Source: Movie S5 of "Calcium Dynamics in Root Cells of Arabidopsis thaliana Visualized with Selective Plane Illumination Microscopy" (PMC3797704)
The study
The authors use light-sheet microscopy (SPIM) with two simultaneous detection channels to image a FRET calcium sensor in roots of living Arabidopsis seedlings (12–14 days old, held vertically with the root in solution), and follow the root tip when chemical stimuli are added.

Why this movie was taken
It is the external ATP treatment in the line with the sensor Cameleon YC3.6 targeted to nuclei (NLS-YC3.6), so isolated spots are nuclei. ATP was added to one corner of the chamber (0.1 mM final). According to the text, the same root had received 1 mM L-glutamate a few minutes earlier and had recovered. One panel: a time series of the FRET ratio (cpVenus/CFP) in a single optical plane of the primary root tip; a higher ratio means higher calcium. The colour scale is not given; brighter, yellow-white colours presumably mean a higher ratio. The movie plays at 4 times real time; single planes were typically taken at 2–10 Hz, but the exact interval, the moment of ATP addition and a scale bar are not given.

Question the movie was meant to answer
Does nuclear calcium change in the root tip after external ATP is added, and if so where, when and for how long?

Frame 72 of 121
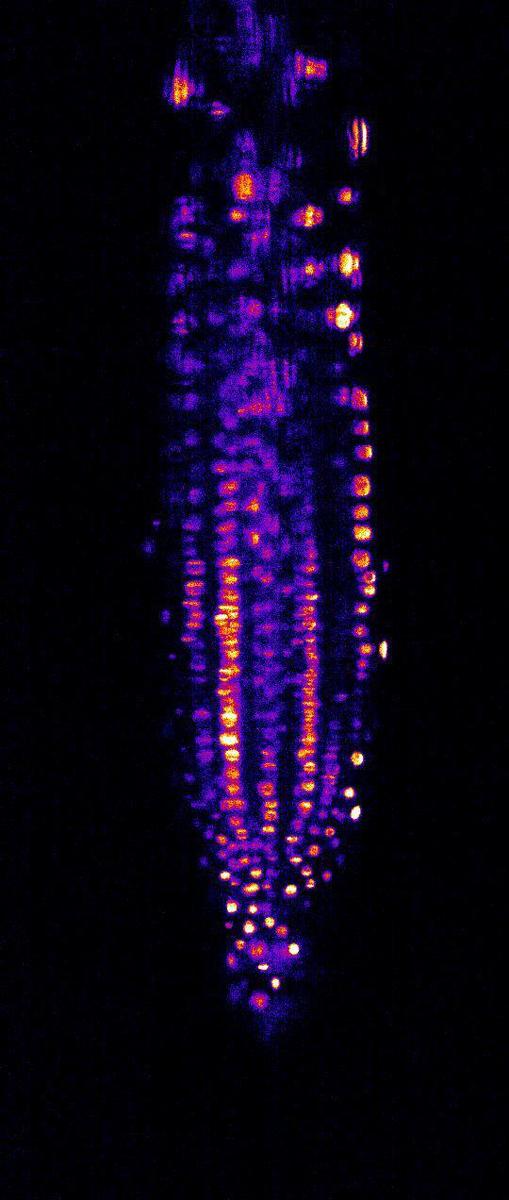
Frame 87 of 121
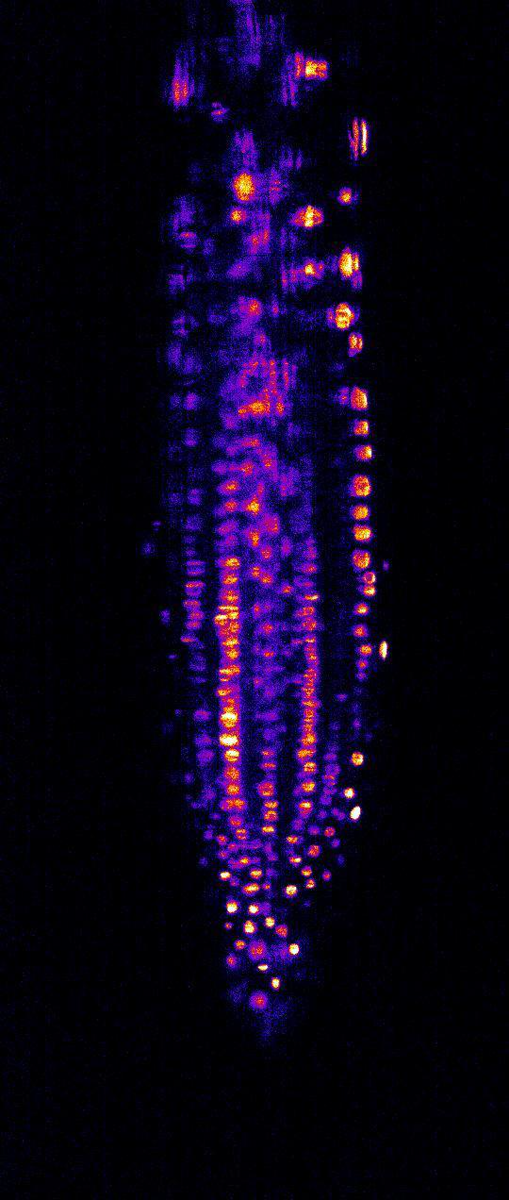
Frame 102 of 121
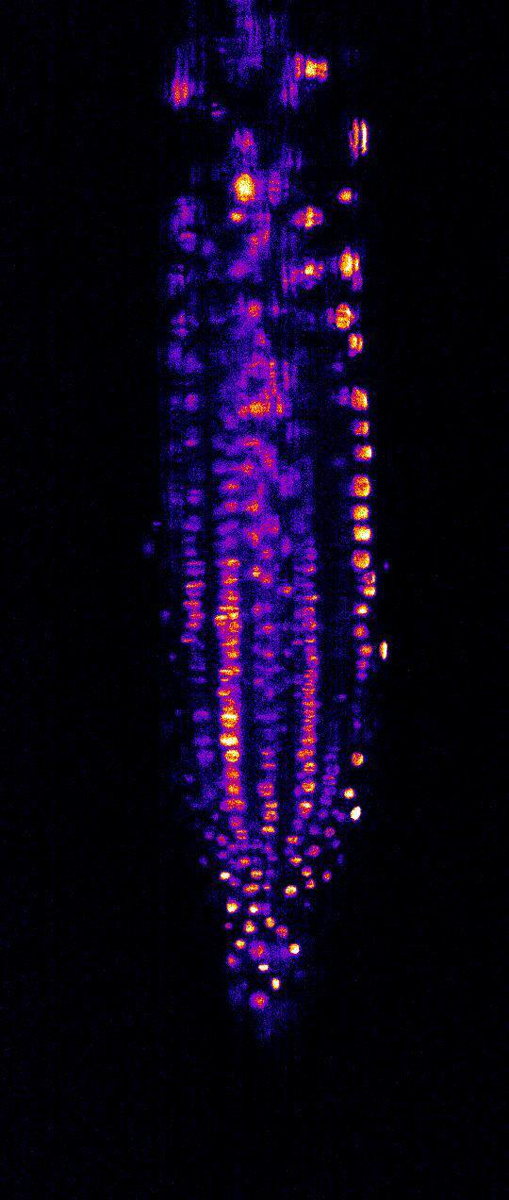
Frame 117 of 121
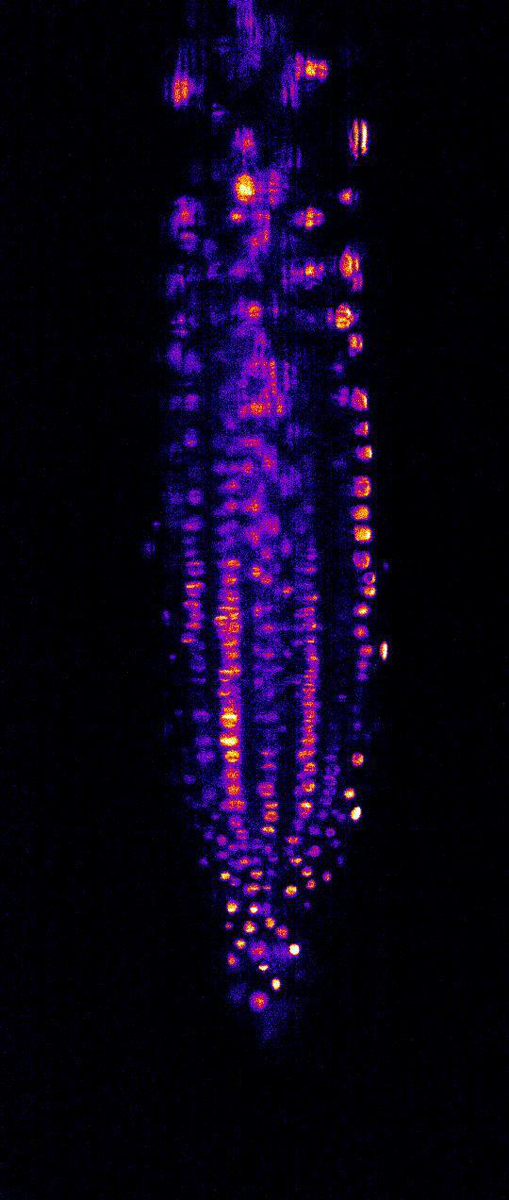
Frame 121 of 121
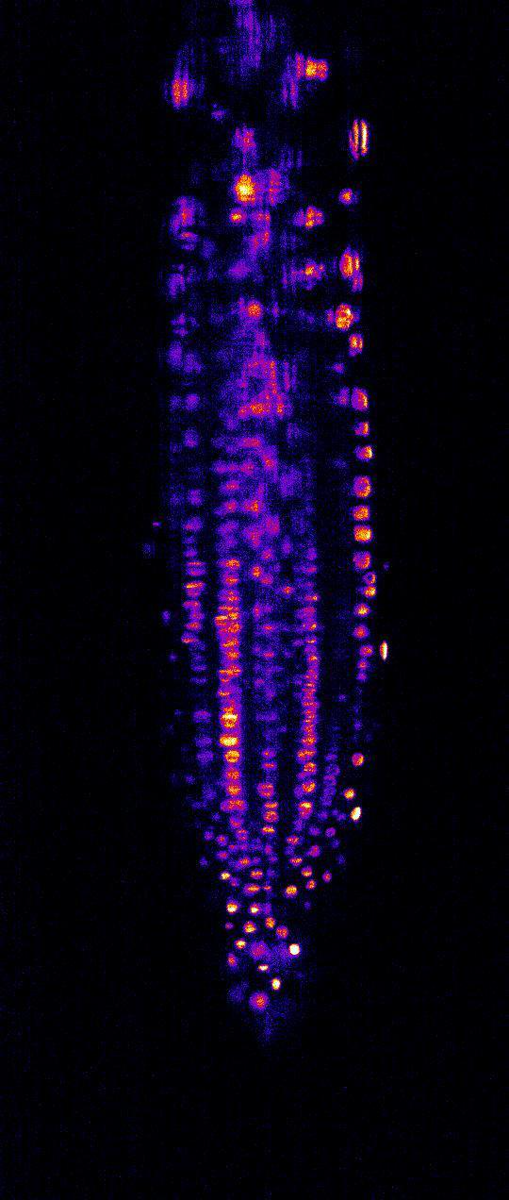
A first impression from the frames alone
The epidermis has a second, weaker calcium rise while the inner files fall. Frames: after partial recovery, epidermal nuclei on the brighter flank climb again from about frames 80-87 and peak near 97-107. The opposite flank follows slightly later, and the brighter flank then drops by 114-121. The adjacent inner files slip over the same period and the root stays put, so a global light or focus change is unlikely. Established: ATP can evoke repeated, unsynchronised calcium oscillations in roots. Inference: cells may leave a refractory period while ATP persists, respond to ATP breakdown products, or receive a signal back from the late-responding inner tissue. The near-shared timing on both flanks suggests a common cue rather than purely independent oscillators.

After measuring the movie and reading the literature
One root flank's nuclei pulse twice after ATP
In one root given ATP, 10 of 18 nuclei along one outer flank showed a second, weaker calcium rise while none of 33 inner-file nuclei did, but repeated calcium pulses after ATP are already known.

When ATP reaches an Arabidopsis root tip, surface nuclei respond first and deeper ones later. The first reader saw the epidermis on both flanks rise again while inner files fell. The tests that would settle the cause, namely separate CFP and cpVenus traces, a mock-treated movie and perfused ATP, cannot be run here.

What is seen is narrower than the claim. On the brighter flank 10 of 18 nuclei re-rise by more than four times the frame noise, including 7 of 7 in the unbroken file used for Figure 3B; 0 of 33 inner-file nuclei do. The six plotted nuclei peak at frames 44-46, trough at 76, peak again at 97 and are near baseline at 121. The palette inflates this; in plain brightness the second rise is about a fifth of the first. Eight of the 18 nuclei do not pass, including most on the meristem side and three further up.

The other flank is weak. There 13 of 17 nuclei pass, later than on the bright side, but a fixed-window comparison is positive in 10 of 17 against 9 of 17 under glutamate. In the bright flank the same comparison is 12 of 18 against 1 of 18. Dim nuclei in the glutamate movie also show a late bump, so they carry little weight. Drift is small and smooth.

Other ATP movies support repetition, not a layer rule. In cytosolic S7 the left flank re-rises in 12 of 15 blocks while inner tissue falls in 15 of 15, but the right flank does not. In S9 edge and centre re-fire together; S8, the only other nuclear ATP movie, shows only a shoulder.

The source says double peaks occur at longer times, that cytosol oscillates and that nuclear peaks are less resolved, and plots later peaks as plane averages. Its plot of these six nuclei ends at 60 s in the trough, apparently just before the second rise; the frame interval behind this match is inferred. Biphasic and unsynchronised oscillating responses to ATP, including nuclear ones, are known.

I favour a second cycle of that known response (about 55%). Uneven arrival of ATP dropped in a corner (about 25%) is weakened, not excluded, by the glutamate movie. Recovery from a refractory state was not supported (rho 0.19, n = 11); breakdown products, feedback and a shared cue are untested. What may be new is the layer contrast, in one plane of one root, and unread papers may already contain it.

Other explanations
(1) Uneven mixing of ATP: 120 uL dropped in one corner of 12 mL; a second front could reach the surface. For: surface cells, loosely shared timing, one side later. Against: L-Glu given the same way to the same root gave no second rise in the right file, n = 1, and Glu receptors may desensitise. About 25%; delivery was not measured.

(2) Motion, focus or light: against for the right file, because inner files do not follow, motion is small and smooth, and timing differs per nucleus: about 5%. For the left flank and dim nuclei it cannot be excluded, since L-Glu shows similar late changes.

(3) ATP breakdown products, or signal back from inner tissue: stele group mean peaks at about frame 83, before the second outer peak. Order only, untested. About 10%.

(4) Carry-over from the earlier L-Glu treatment: not excluded. About 5%.

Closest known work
Nearest: PMC3797704 (source, opened). Same movie; reports double or multiple peaks after ATP as plane averages. Left as new: only that, in one plane of one root, a file of outer nuclei re-rises while inner files do not.

PMC6943698 (opened, passages): biphasic root signals, non-synchronised single-cell oscillations beneath averages (citing Tanaka 2010, Krebs 2012, Costa 2017) and non-synchronous nuclear YC3.6 oscillations after ATP (Krebs 2012). Same phenomenon; the passages read do not compare layers.

PMC10286661 (opened, passages): biphasic ATP signature, second phase sub-apical at 2.5 mm after about 50 s; here the same cells rise twice.

PMC5835324 (opened, passages): elongation-zone epidermis, 0.1 mM ATP gave a cytosolic peak then smaller oscillations (1.94 per min), described as cytoplasm-specific; here the nuclear sensor re-rises once after roughly 50 frames.

Not read: PMC2949047 (Tanaka 2010, not in the open collection), Krebs 2012, Loro 2012, Krogman 2020 (not found). One of these may already show the layer contrast. PMC9211375 and PMC6737080: abstract openings only.

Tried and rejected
Gray-level traces alone: the palette's RGB sum is not monotone in mid-range, so the test was repeated with R+G inversion and the right-flank rise remained. Exact per-pixel LUT inversion: colour residual about 38, rejected. Refractory prediction: not found. Two-peak detection in S8 flagged 118 of 209 spots but includes pre-stimulus peaks and noise, so it is not used as support. S8 and S9 are 3D renderings, so 'centre' includes overlying surface cells. The 4x-noise test was not run on S4; only the fixed window was compared.

